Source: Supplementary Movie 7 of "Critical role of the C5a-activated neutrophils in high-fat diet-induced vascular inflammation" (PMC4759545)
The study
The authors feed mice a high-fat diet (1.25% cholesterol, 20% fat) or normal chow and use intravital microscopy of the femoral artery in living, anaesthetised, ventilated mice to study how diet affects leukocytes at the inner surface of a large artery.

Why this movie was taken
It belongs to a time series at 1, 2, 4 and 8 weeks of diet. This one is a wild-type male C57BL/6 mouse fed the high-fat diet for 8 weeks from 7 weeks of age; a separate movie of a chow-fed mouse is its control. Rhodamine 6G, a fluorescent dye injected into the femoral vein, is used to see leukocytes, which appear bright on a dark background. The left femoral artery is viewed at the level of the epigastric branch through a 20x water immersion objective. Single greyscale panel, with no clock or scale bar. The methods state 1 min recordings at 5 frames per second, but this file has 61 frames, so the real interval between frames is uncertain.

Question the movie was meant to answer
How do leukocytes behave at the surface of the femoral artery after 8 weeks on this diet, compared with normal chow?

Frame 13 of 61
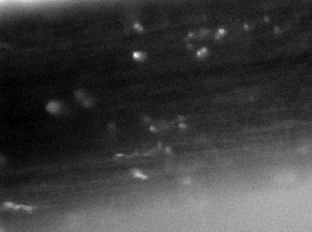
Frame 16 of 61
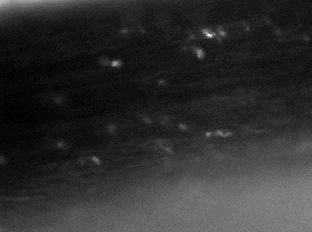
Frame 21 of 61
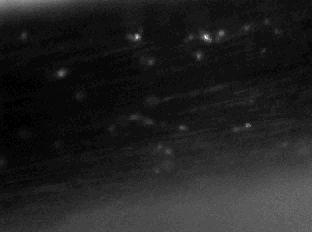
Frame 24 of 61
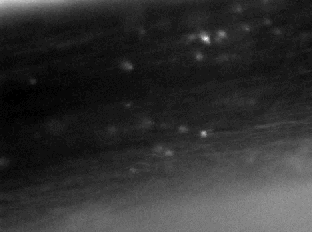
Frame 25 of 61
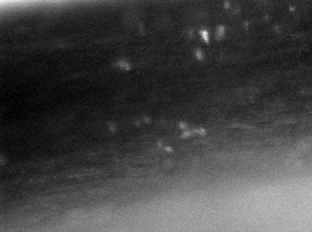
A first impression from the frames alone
Both lasting recruits joined an existing cluster, so held cells may seed further arrest. A bright leukocyte appears in the upper cluster at frames 14 to 15 and remains to frame 61. A dim one settles against a held cell there from about frame 36 and stays. Meanwhile many rollers cross the dark downstream part without a lasting stop. Two arrests at one place could reflect a patch of endothelium with more integrin ligand or chemokine, locally disturbed flow near the branch, or ligands carried by the held leukocytes or platelets. Two events are too few to separate chance from seeding. Held cells did not stop every visitor: the roller that touched the cell below the cluster at frames 48 to 49 left again.

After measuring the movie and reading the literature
Two late arrivals near held cells, likely chance
In one mouse fed a fatty diet, 2 of 2 lasting new arrivals stopped beside white blood cells already held on the artery wall, but passing cells are often that close too, and new stops in the one other movie that could be tested showed no such grouping.

White blood cells that stop on an artery wall might help later cells stop beside them. In this movie 2 of 2 new cells that stayed to the end settled by cells already held. The arrivals are real; that held cells caused them is not supported.

The first appears at frames 14-15 in a gap between held cells. Its local signal rises fourfold while two neighbours rise 10-18%, which a change of focus would not give. No rolling approach is seen. The second, dim cell appears at frame 36 about 6 um from a held cell; refocusing is less firmly excluded for it. Both creep about 10 px, the second away from its neighbour.

The evidence against a chance reading comes first. Among all moving detections, only 13% and 7% lie as close to a held cell as these two did, combined p=0.051. They also have the two lowest percentiles of the 12 new stops tested. But the pattern was picked because it looked striking, and in the upper upstream band, where the group sits, 31% and 21% of moving cells are as close, combined p=0.24. The group also lost visitors: one sat against the lower held cell until about frame 17 and left.

Only one of five other movies opened could test the idea. Movie 10, a high-fat mouse given control antibody, has nine tracked new stops, two of them probably one creeping cell. Pooled with three here, distances to held cells match those of passing cells (n=12, KS p=0.47). The test detects full simulated seeding every time and half seeding in 76% of runs. Weak seeding, or an effect special to this mouse, could be missed.

The source paper counts adherent and rolling cells and shows small groups in Fig. 1a, but in the parts read (text, Figs 1 and 2, supplement text) it does not analyse where cells stop. The nearest paper opened, PMC10407253, already shows that adhered neutrophils promote later adhesion to cultured endothelium; only the arterial setting would be new, and two events do not establish it.

My reading is two ordinary arrests in a busy, well-focused strip of wall (about 65%). A sticky patch (about 20%) and seeding by held cells (about 10%) remain possible and cannot be separated without labels, shear measurements and longer recordings in several mice.

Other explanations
(a) Sticky patch of endothelium (more ligand, or disturbed flow near the branch), about 20%. For: 2 of 2 lasting arrests in a band already holding several cells. Against: none measured beyond the chance comparison; untestable here.
(b) Seeding by held cells (leukocyte or platelet secondary capture, or endothelium primed by earlier cells), about 10%. For: same 2 of 2, and the chemistry is published. Against: recruit 1 shows no contact-then-stop sequence, though frames may be too sparse to catch one; recruit 2 creeps away from its neighbour; one tracked visitor left and the first reader describes another at frames 48-49; movie 10 shows no grouping.
(c) Cells coming into focus, about 5%: very unlikely for recruit 1; possible for recruit 2.

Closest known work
Nearest: PMC10407253 (opened passages). Neutrophils already adhered to cultured endothelium increase adhesion of a second wave through JNK1-MARCKSL1 filopodia; it also notes that neutrophils can bind adherent neutrophils via L-selectin. Same: held cells promote more adhesion. Differs: cultured endothelium, mechanism tested. What would be left as new is only the setting, a large artery in a wild-type mouse on a high-fat diet, and this movie does not establish it.
PMC8787128 (review, opened passages): secondary capture through leukocytes and platelets, and disturbed flow at branches raising VCAM-1 and ICAM-1. Same candidate mechanisms; no map of arrests.
PMC3591208 (opened passages): same femoral artery view in ApoE-/- mice, counts cells still for 3 s or more; no spatial analysis in the passages found.
PMC10503216, PMC8437435, PMC6456621 (not opened; search results): transmigration hotspots.
PMC2193459 (recalled, not available): untested lead.

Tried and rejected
Phase-correlation registration was pulled by moving cells, so the main movie was registered on held cells. Brightness varies strongly between frames (mean 23-70), so signals were divided by the median held-cell peak. The tracker re-detected old faint spots as new stops; 8 were removed by requiring the signal to double; before that, the pooled result was also null (KS p=0.91, two-sided). Refocusing of the dim blob near (203,33) was rejected as the source of recruit 1. Measurements against my reading: unconditioned combined p=0.051, and the two lasting arrests here have the lowest percentiles of all 12. Limits: moving detections are not independent cells; held cells are found only where the wall is in focus; 9 of the 12 stops come from one mouse, two of them probably one cell, several are slow creepers rather than firm arrests; power against weak seeding is low; true frame interval unknown.

